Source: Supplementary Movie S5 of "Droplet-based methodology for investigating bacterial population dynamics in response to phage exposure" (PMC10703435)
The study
The authors trap picolitre water-in-oil droplets containing Escherichia coli in a microfluidic chip and use time-lapse fluorescence microscopy to follow bacterial populations with or without lytic phages (T7, MS2, Qβ).

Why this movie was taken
It is an example droplet from the long experiment with the RNA phage Qβ, which infects through F-pili. The bacteria express GFP constitutively from the chromosome and carry the F plasmid (probably strain TB193 F+; not restated for this experiment). They were mixed with phage (about 14 per cell) in LB-based medium before droplets were made, and kept at 30°C. White signal is GFP in bacteria; the phage is not labelled. One panel shows one droplet, in a trap 60 µm wide and about 15 µm high, at a single focal plane near mid-height, so cells above or below look blurred. One frame every 3 min; printed clock 26 to 1397 min, probably counted from phage addition. The yellow bar is probably 10 µm (stated for Movie S1).

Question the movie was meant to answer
How does the bacterial population in a droplet change over many hours with phage Qβ, and can it be imaged stably for that long?

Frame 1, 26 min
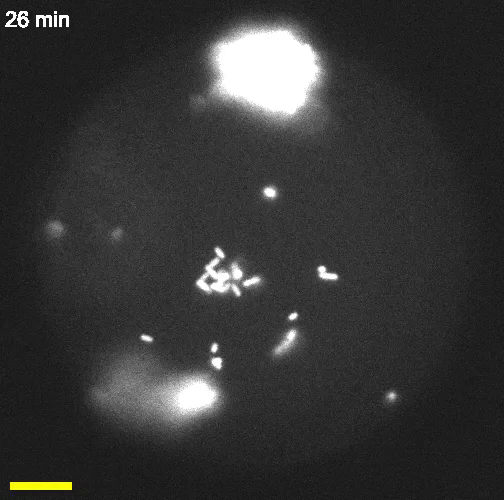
The droplet is a closed culture of a few tens of picolitres, in which *E. coli*, Qβ and their progeny share one finite supply of nutrients. The bacteria carry the F plasmid, whose genes build the thin, retractable pili used for conjugation. Qβ binds the sides of these pili and sends in its RNA genome, which is translated directly and copied by a replicase built partly from host proteins. From other work, its A2 protein then blocks MurA, starving the cell of wall precursors until it bursts as it tries to grow. At about 14 phage per cell most piliated cells could be infected early, but cells without pili can escape. The movie tests whether lysis or growth wins over many hours.

At 26 min the cells are still intact: the rods in focus are short, about 2 µm, and hold their GFP, so no lysis is evident. Infected cells would probably still be in the latent period, but infection itself is invisible here. The population is already aggregated, with a saturated mass at the droplet edge, a blurred clump opposite, a loose group of a dozen or so cells, and scattered singles. Growth since mixing could not have built such masses from single cells, so they probably formed earlier, perhaps held by F-pili.

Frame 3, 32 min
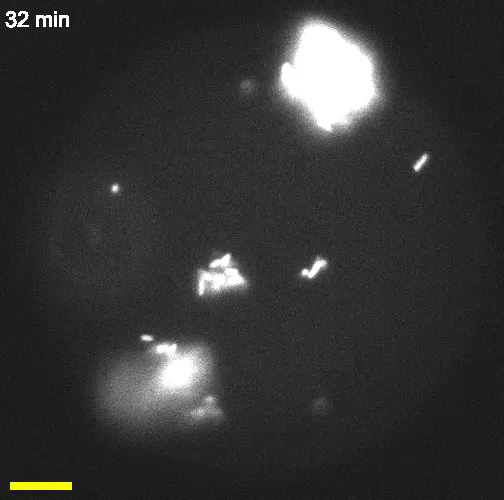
The bacteria are rearranging faster than they could be growing, and contacts between cells appear to decide who moves together. In 6 minutes the large mass slides about 10 µm along the droplet edge and turns, yet stays whole, so its cells are firmly bound. The loose central group stays where it was but draws in from about 10 to 8 µm across, and the neighbouring pair turns without separating. F-pili in other work retract and pull cells into direct contact, which could explain the tightening, though random tumbling or cells tilting out of the focal plane could look the same. Because the central group holds its place while the mass travels, the droplet is not simply rotating; internal flow or swimming cells probably push the mass.

Several free cells vanish from focus while others appear, so these losses do not show lysis. No burst or GFP release is evident, and six minutes is too short to measure division.

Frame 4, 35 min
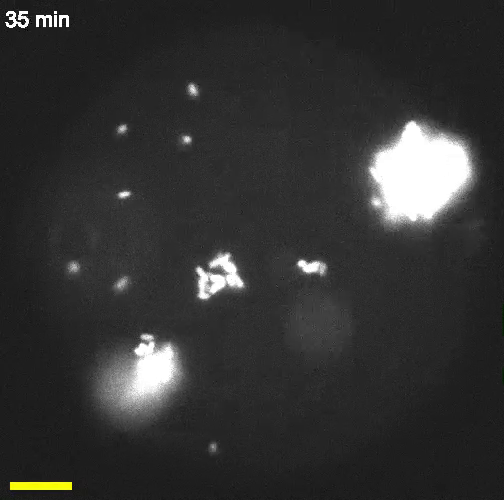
The large aggregate is carried through the droplet as one body, which strengthens the case that its cells are firmly bound. In 3 minutes it travels about 22 µm, far more than in the previous 6, and turns, yet keeps its size. The central group still holds its place, so local flow or swimming cells probably drive the mass. That group remains about 8 µm across but now opens gaps between its cells, so its bonds allow rearrangement, and this weakens the idea of steady tightening by pilus retraction.

About seven free cells are now in view, mostly opposite the mass; so many could not come from division in 3 minutes. They probably entered the focal plane, although some may have been shed from clumps. The lone rod in the mass's path is gone, perhaps captured or displaced. A faint 10 µm disc is probably a cell far out of focus: GFP freed by lysis would spread away within seconds. Phage killing remains undetected.

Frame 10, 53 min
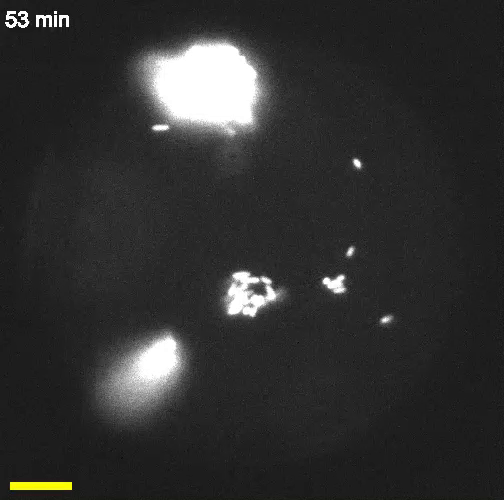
The large aggregate remains bound through a long stop and a sudden move: it lingers at the droplet edge from 38 to 50 min, then travels about 34 µm along it in the last 3 minutes. In that same step the central group and its small neighbour shift about 5 µm together, roughly opposite to the mass, as circulating fluid displaced by the mass would carry them. Swimming cells or oil flow at the interface could supply the push. The clump across the droplet barely moves, so it is probably stuck to the interface or wall.

The small neighbour goes from about three to four or five lobes, which fits a division in rich medium at 30°C, though cells tilting into focus could mimic this. The central group still rearranges its rods without scattering. The aggregates persist and cells keep their GFP, so no lysis is detectable; infected cells could still be in the latent period, which is probably long at 30°C.

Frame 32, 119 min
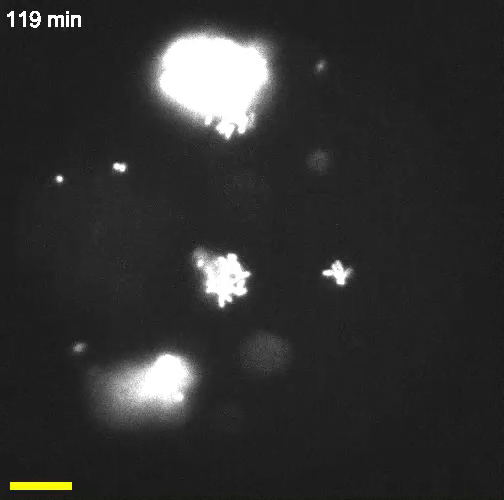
The bacteria stay clumped and show only modest signs of growth, with no detectable lysis nearly two hours after mixing. The central group closes its gaps by about 86 min and then stays dense, about 8 µm across, with rods projecting from its rim. Division could fill these spaces, as could pilus-driven packing or cells shifting into focus. The small neighbour varies between about three and five lobes without expanding steadily, so the division suggested earlier was more likely a change in orientation.

Uninfected *E. coli* in LB at 30°C would probably double once or twice in 66 minutes. The small cluster's failure to do so could mean infected cells are slowing, or that daughters are swimming off or lie out of focus.

The large mass has stopped travelling and stays at the droplet edge, probably attached there. Rods now fringe its inner side, through division, capture or turning. Its saturated core hides growth or death inside.

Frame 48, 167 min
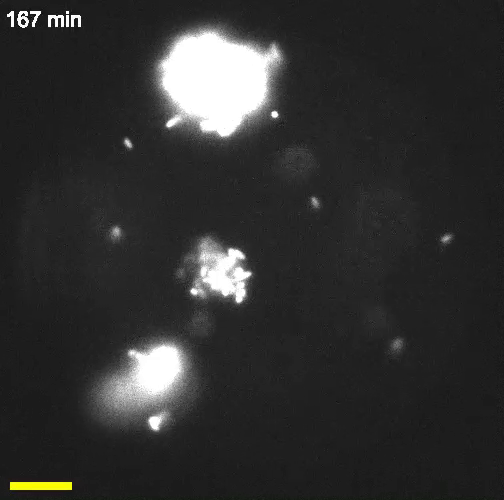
The bacteria are exchanging cells between free and clumped states while the droplet as a whole gains little visible biomass. The small neighbour breaks from its long-held position between 122 and 125 min and circles through the lower half of the droplet as an intact group of four or five rods. It passes the far side of the lower clump at 146 min, and by 149 a group of the same size and shape is attached to that clump, where it stays until 164. It was probably captured after several minutes of free travel. By 167 the attachment is no longer distinct, as the clump has shifted or turned.

The central group stays put but spreads from about 9 to 12 µm, adding blurred cells on one side. Division and capture could both contribute, so net growth is likely but slow. The large mass rounds up without clearly enlarging.

Qβ takes about an hour from infection to burst in other work (PMC3150450). At 167 min its first round of lysis would probably be over even at 30°C, making the earlier appeal to a latent period less convincing. The surviving cells may lack pili or be shielded within clumps; scattered lysis could still go unseen.

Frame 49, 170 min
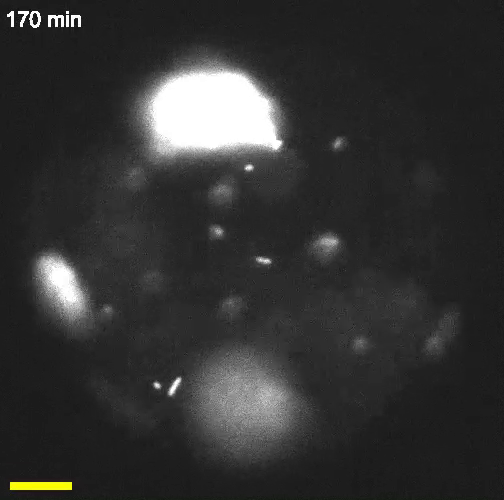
The droplet's contents are rearranged all at once, which points to mechanical stirring rather than phage killing. In 3 minutes the large aggregate shifts inward by about 5 µm and now shows a flat inner face. The central group, nearly fixed for more than two hours, and the lower clump are no longer recognisable. An elongated cluster now lies at the droplet's side edge, and a blurred body about 18 µm across sits near the bottom. These are probably the displaced clumps, turned or moved out of focus. GFP freed by lysis would have spread through the droplet rather than stay local.

Swimming cells would hardly move everything together, so oil flow or droplet rotation is likely; replacement by a neighbouring droplet cannot be excluded. The lower clump's attachment was therefore probably weaker than I suggested.

The free rods still hold GFP, and one is about 3 µm long, consistent with growth before division. Clump sizes cannot be compared across this step.

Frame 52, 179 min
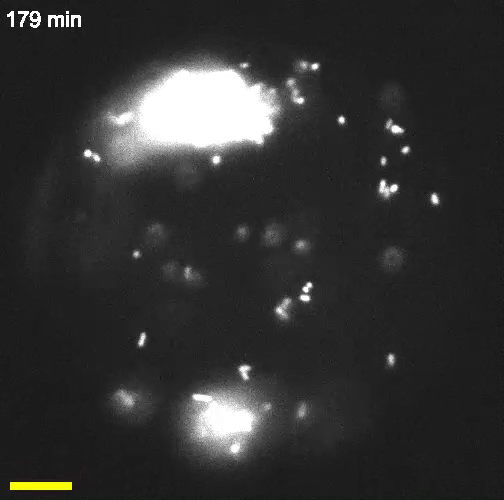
The population shifts toward single cells and small groups: the free bacteria in focus rise from about five to more than twenty, most of them already present by 173 min. Division cannot multiply cells that fast. The elongated cluster at the side edge also disappears by 173 min, just as the large aggregate gains a tapered extension on that side, so the cluster probably broke up, joined the aggregate or did both. Cells stirred into the focal plane would give the same rise, so the release of cells from clumps is not proven.

The blurred body near the bottom sharpens into a dense core with rods, confirming that it is a clump that was out of focus. A rod about 3 µm long, free beside it at 170 min, is probably the one lying against it by 176 min, which would be a capture.

The large aggregate holds its place, while free cells change position completely every 3 minutes through swimming or flow. The free cells keep their GFP, so phage killing remains undetected.

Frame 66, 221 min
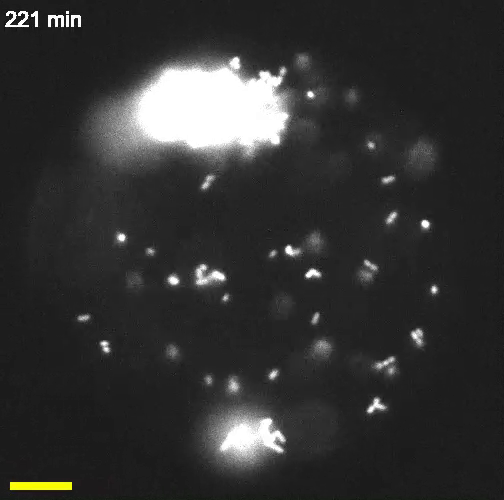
The free population persists and its cells are probably growing and dividing despite the phage. About two dozen free cells and small groups stay in view, so the rise after the stirring was not a momentary passage through the focal plane, though it may still reflect stirred cells. Rods of 3.5 to 4 µm, some bent or pinched near the middle, appear at 206 and 215 min, and many cells now sit in pairs or V shapes. These fit recent division with daughters still attached, although F-pili could also join two cells.

The bacteria still exchange between free and clumped states. A loose group of about ten rods lies some 14 µm from the lower clump at 215 min; by 221 min a similar branched cluster touches it, probably captured. The large aggregate stays put while rods fringe its inner end.

Continued division would mean these cells escaped productive infection, perhaps by lacking pili. No lysis is evident, though a burst between frames would be missed.

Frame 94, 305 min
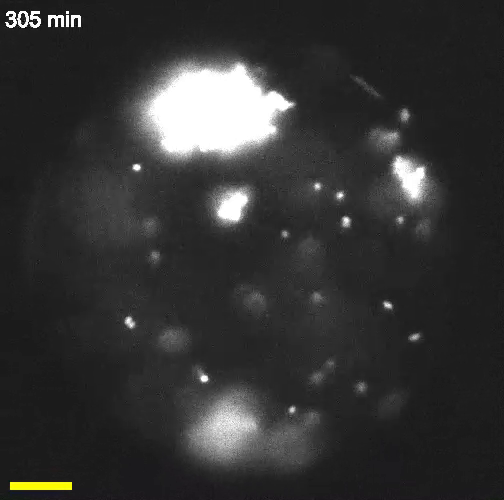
The bacteria keep trading cells between clumps and fluid, while chains suggest that some still divide slowly. Between 251 and 254 min the blurred extension at the large aggregate's outer end disappears just as a lobe about 5 µm wide appears at its inner end. The mass therefore probably rocked and exposed cells it already held, rather than gathering them one by one. The lobe, fringed with rods, shifts beneath the aggregate, lies midway along its inward face at 302 and is free by 305, a fairly clear detachment. A second clump, forming at the side edge since about 284, is compact by then.

Chains of three to five cells at 278 and 290 min fit division without separation, yet free cells and small groups rise only from about 30 to 35-40 in over an hour, so net growth is probably slow. About half of them leave view between 302 and 305. That is too sudden for capture by the two clumps, and no burst is seen, so flow or a focus shift is likelier. The faint 6 µm streak is perhaps a cell swimming during exposure.

The branched group I thought captured sits about 9 µm from the lower clump by 236 min, so that contact was probably transient or only apparent.

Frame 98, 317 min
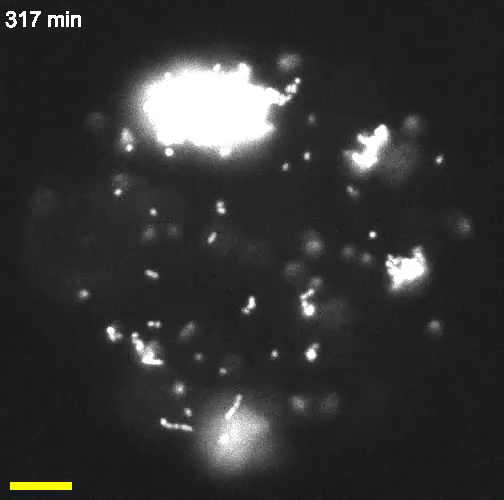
The bacteria return to a mixed state of singles, small groups and mobile clumps, so the cells missing at 305 min had mostly left focus rather than lysed or gathered for good. By 308 min the free cells and small groups again number roughly three dozen, too fast for division.

The compact clump that came off the large aggregate travels about 30 µm to the side edge, staying together while opening a looser, fringed outline. A branched cluster touches the aggregate's inner end at 308 min, separates by 311 and drifts about 15 µm along the edge. Contact alone therefore does not guarantee capture. Smaller groups near it at 314 min are no longer distinct by 317, when it is elongated, so they may have joined it. Both clumps head the same way, suggesting shared flow, while the aggregate stays put.

Beaded chains about 5 µm long fit division without separation, so some cells probably keep growing. No burst is evident.

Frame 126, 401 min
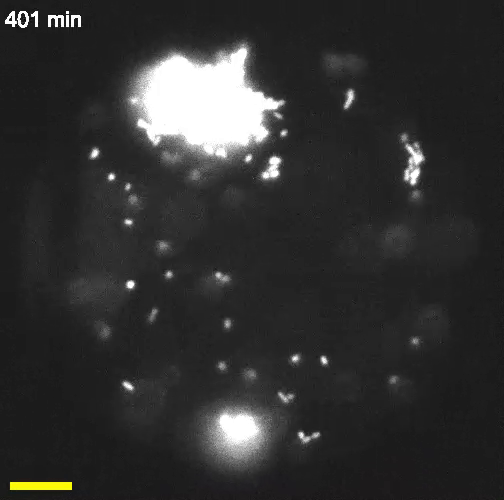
The bacteria keep exchanging between free and clumped states, with no rise in total biomass: the droplet's summed GFP slips by nearly a tenth over 84 minutes. A branched cluster, perhaps the loosened fringed clump, hovers near the lower clump from about 341 min, touches it at 359 and has merged by 362, when the lower clump gains a dense bright core that persists to 401. Capture within one interval fits, though tilting into focus could add brightness. Not every contact lasts: a bright body lies against the same clump at 353 and is gone by 356.

The other compact clump is still tight beside the large aggregate at 353. A loose fan of about ten rods lies near there at 359 and 362, so the clump may have opened out. The aggregate stays put and raises a horn about 4 µm long by 401, through attachment, rearrangement or growth.

The free cells number about 35 to 40 until 398 min, then dip to about 29; the deeper dip at 305 reversed, so this does not show lysis. I leaned on phage to explain slow growth, but hundreds of cells in tens of picolitres would already approach stationary density, so nutrient limitation is equally plausible.

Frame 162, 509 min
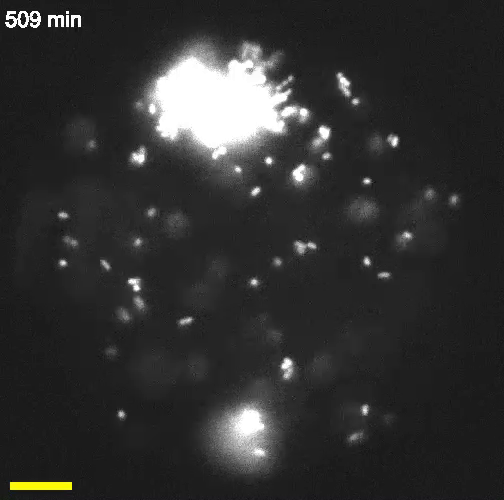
The bacteria now look more like a culture running out of nutrients than one being cleared by phage. The droplet's summed GFP stays flat from about 425 to 509 min. A beaded chain of about four short cells at the large aggregate's inner end stays 3.5 to 4 µm long from 416 to at least 494 min, without lengthening or bursting. Uninfected *E. coli* growing in LB at 30°C should lengthen clearly in that time, so these cells have probably slowed or stopped, and I was too quick to take beaded chains as signs of ongoing growth. Slowing could also reflect infection, and the chain's base is hidden in the saturated mass.

Free cells are now typically about 1.5 µm long, against about 1.8 µm near 200 min, as expected when *E. coli* divides without regrowing on entering stationary phase. Those in view fall to about 23 by 407 min, recover to about 36 by 413 and then mostly stay between 30 and 45, so the drop at 401 was reversible.

The side-edge cluster is gone by 419 min, and another loose group near the lower clump at 491 is gone by 509. By 509 the aggregate has opened its inner fringe and its bright outline has shrunk by several percent since about 470 min, through turning or perhaps a first loss of cells.

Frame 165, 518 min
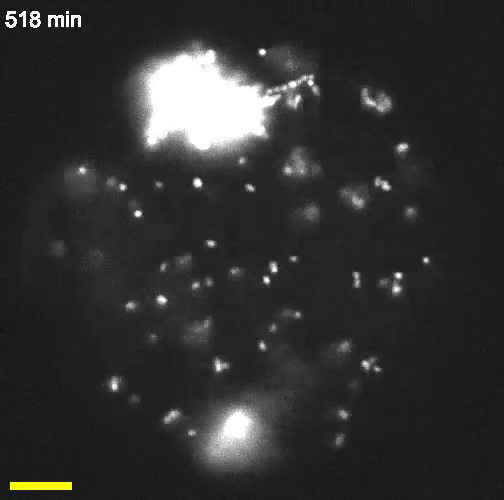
The bacteria rearrange the large aggregate's surface much faster than they could grow. In the first 3 minutes its open inner fringe is lost, through shedding, turning or both, and a blurred arm about 6 µm long appears, then is gone by 515 min. The beaded chain of short cells, still about 3.5 µm long at 515 and in the place it has held since 416, is suddenly part of a line about 10 µm long with a hooked tip at 518. No *E. coli* chain could grow that much in 3 minutes, so free cells or a passing chain probably touched its tip, or a hidden part swung into focus. F-pili could join cells this way, as could division without separation in a chain formed earlier.

The added length therefore comes from attachment or orientation, while the original chain had not lengthened for well over an hour, which still supports slowed growth.

About 35 to 45 free cells and small groups keep their GFP and the lower clump keeps its core; no lysis is evident.

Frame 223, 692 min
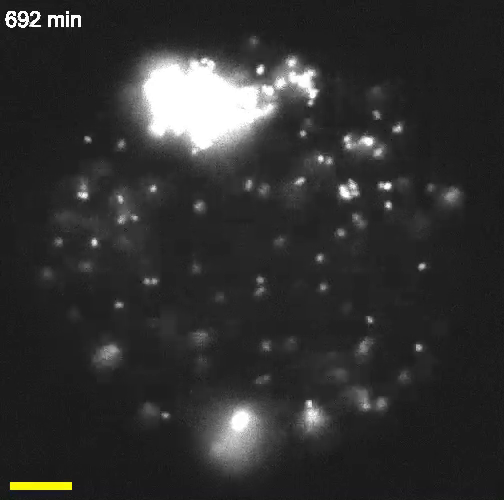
The bacteria leave the large aggregate for the surrounding fluid without multiplying overall. The aggregate's saturated outline shrinks from about 240 µm² at 518 min to 205 by 600, while the free cells and small groups in focus rise from about 40 to 50 or more and stay near there. The GFP outside the clumps grows by about half, yet the droplet's total changes by less than 3%. Redistribution therefore fits far better than growth or lysis, although turning of the aggregate could account for part of it. Starving cells making fewer adhesive contacts could cause it, but that is a guess.

The hooked chain is back to a short stub by 521 min, so that attachment was very brief. By 575 min an open clump of perhaps twenty rods lies about 10 µm from the aggregate's inner end; two or three such groups are there by 605. The nearer one is a ring about 6 µm wide at 635, opens at 662, and by 692 a branched cluster meets the aggregate through a few beads. Stepwise capture fits, though cells may have been swapped between frames.

Stationary *E. coli* are not susceptible to Qβ in other work (PMC3150450), so new infection would probably become rarer. Cells at 692 are typically about 1.5 µm long, consistent with starvation.

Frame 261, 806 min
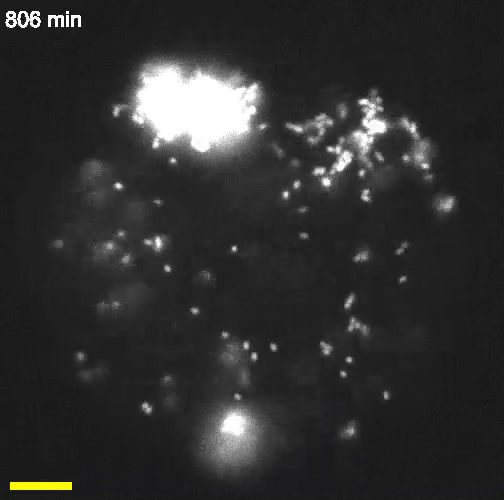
The bacteria outside the old clumps gather beside the large aggregate, where by the end they form a wide, open network. Groups meet and stick faster than cells could multiply: an 8 µm branched cluster lies at the side edge at 749 min, several loose groups hold that region at 767, and the groups are still distinct at 803. Only by 806 do branches and small clusters span about 24 µm, so the last joining took 3 minutes or less, and some may only overlap in projection. The open branching suggests that cells stick where they first touch and pack little afterwards. F-pili, antigen 43 or curli could hold them; curli are made at or below 30°C under stationary-phase control and are concentrated in dense *E. coli* aggregates (PMC5050211).

Free cells away from this region drop by about half near 790 min, as capture or loss of focus would predict, but have partly recovered by 806. The aggregate's tapered inner end becomes blunt, through shedding or turning. The branched cluster touching it at 692 is gone by 710 without visible enlargement, so the stepwise capture I proposed is unproven. Cells and clumps keep their GFP; no lysis is evident.

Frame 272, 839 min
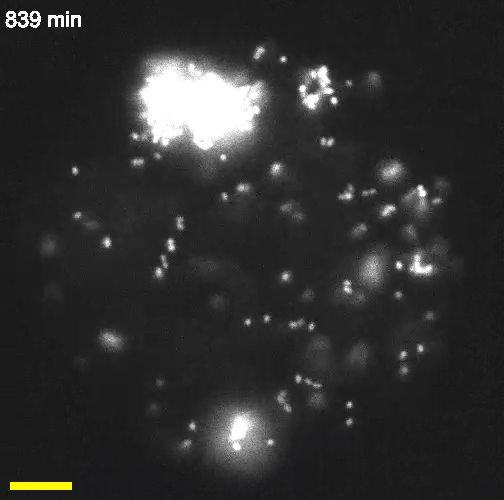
The bacteria fail to hold the wide network together, showing that the links between its groups were much weaker than those within them. By 809 min, one interval later, gaps have opened between a blurred cluster, a loose branch and single cells. By 812 there is a compact clump about 8 µm wide with small branched groups around it. The 24 µm span was therefore probably several groups touching lightly or overlapping in projection, for 3 minutes or little more.

The pieces keep moving and changing shape, but groups of 4 to 7 µm recur beside the large aggregate. An open cluster lies near its inner end from 824 to 833 min, and a similar ring of about a dozen cells sits some 9 µm away by 839. If they are the same group, its cells stayed joined while nearby contact with the aggregate brought no capture. Flow or swimming could pull apart groups held by few contacts, whereas the large aggregate, with many more, stays intact and in place.

Some fifty free cells and small groups are in view, so the dip near 790 was not lasting loss. No widespread lysis is evident; intact dead cells could also keep their GFP, so this does not show that all are alive.

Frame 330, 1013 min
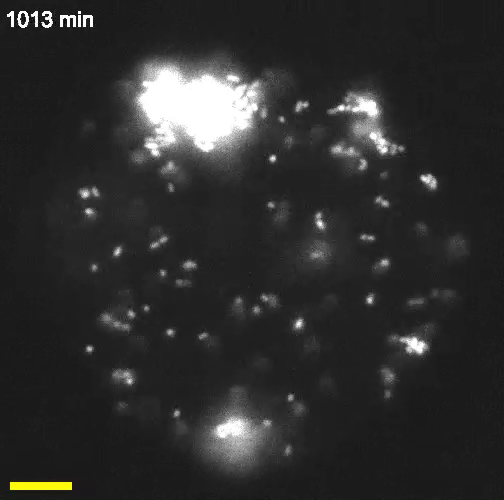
The bacteria have reached something like a steady state, in which cells keep changing partners while the population neither expands nor collapses. Some forty to sixty free cells and small groups are in view throughout these 174 minutes, enough time for several doublings in fresh LB at 30°C. Most are still short, about 1.5 µm, so nutrient limitation remains the likeliest cause, although slow division balanced by scattered lysis would look similar.

A mobile clump recurs near the droplet's side edge: hooked at 926 min, broader at 956. A rounded, partly blurred one lies nearer the large aggregate by 983, and at 1013 branched groups there span about 12 µm. They may be one clump drifting, turning and gaining cells, or different ones. The large aggregate stays in place but loosens a tuft of rods on its outer side, while the lower clump keeps its core.

The droplet's summed GFP falls by only about 6%, a slow, even decline that bleaching or reduced GFP synthesis could explain and that shows no sudden loss of cells.

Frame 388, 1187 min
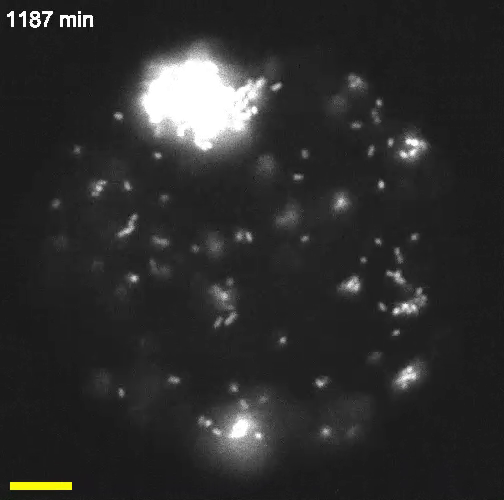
The bacteria in the large aggregate reshape one part of it while the rest holds still. Between 1097 and about 1106 min the outer lobe and the notch beside it are lost, leaving a rounder mass. The outer tuft frays and comes away over the same minutes: it hangs loosely at 1097, is almost separate at 1100 and has left the surface by 1106. The tuft that had loosened was therefore probably shed as a small group, although the rest of the aggregate did not disperse. The rods fringing the inner end and the small knob below keep nearly the same arrangement throughout, so the whole aggregate did not turn; the outer lobe probably folded or slid against its neighbours and cast off the tuft.

The fringe cells show little lengthening, multiplication or bursting over nearly three hours. This supports growth arrest better than the earlier chains did, although shed daughters would be missed.

The mobile clump is less cohesive: a 12 µm band along the side edge at 1043 min, it breaks up or drifts from view, and only groups of about 3 to 6 µm remain at that edge by 1187. Free cells dip and recover to several dozen, with no widespread lysis evident.

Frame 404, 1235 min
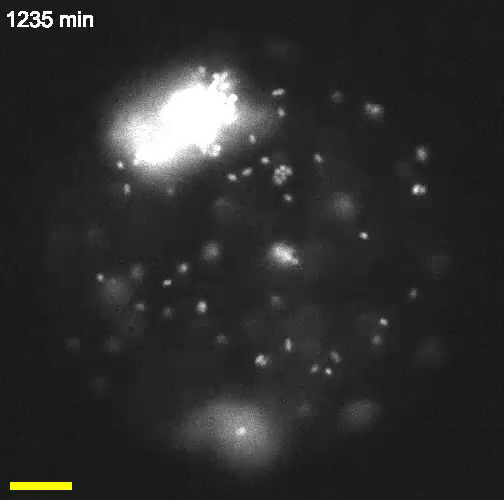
The bacteria keep the large aggregate's surface fixed until a sudden disturbance pivots it, much like the stirring at 170 min. Through 1232 min the fringe rods and the knob below hold nearly the same arrangement, without clear lengthening or bursting, extending the evidence for growth arrest. Within the next 3 minutes the aggregate moves about 4 µm toward the droplet's interior and swings round by roughly 35 to 40°, with one end blurring. The same fringe and knob remain recognisable in their new direction, so the cells moved together and stayed bound; some tilt is also likely. The lower clump loses its sharp core at the same time, leaving one bright point in a wider haze.

Two distant clumps changing together point to oil flow, droplet rotation or a focus shift rather than biology. A focus shift alone would not explain the pivot. GFP freed by lysis would spread through the droplet, so the haze probably means intact cells out of focus.

Sharp free cells fall from about 50 to 30 in that step, and many look short and round, probably from tilt or defocus; death cannot be judged here. A small ring of cells near the aggregate may be a shed piece, though its origin was not seen.

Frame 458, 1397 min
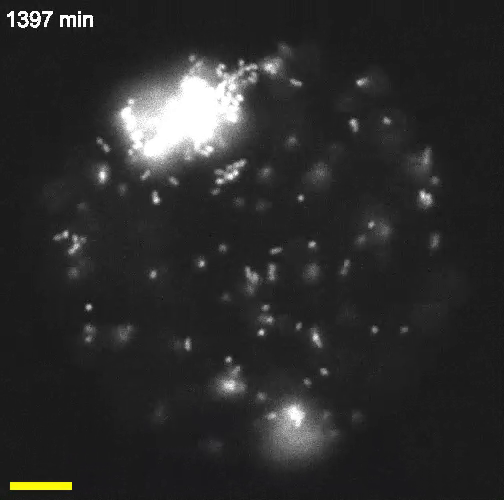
The bacteria end the movie as a persistent, still rearranging population, with no widespread lysis almost a day into the experiment. Already by 1238 min the rods at the aggregate's outer end and the lower clump's core are sharp again, and free cells recover to more than fifty by 1241. That supports brief defocus, not cell loss, at 1235. The displacement itself lasts. The aggregate keeps its new position and direction to the end, with much the same fringe and no clear lengthening or bursting, consistent with growth arrest. The lower clump lies about 4 µm further along the droplet edge, and its bright part shifts up to 6 µm more and back (1262, 1355 and 1397 min), so it is less firmly fixed than the aggregate or changes which part is in focus.

An open network near the aggregate's inner end at 1343 is gone by 1370. A beaded arm about 8 µm long, absent at 1388, reaches from that end to a small clump by 1397. Free groups probably attached, since arrested cells could not grow it in 9 minutes.

Qβ therefore did not clear this droplet. Missing pili, resistance or starvation could explain survival; partial resistance through a pilus-assembly gene evolves in other Qβ cultures (PMC3150450). Without a phage-free droplet its effect on growth remains unknown.

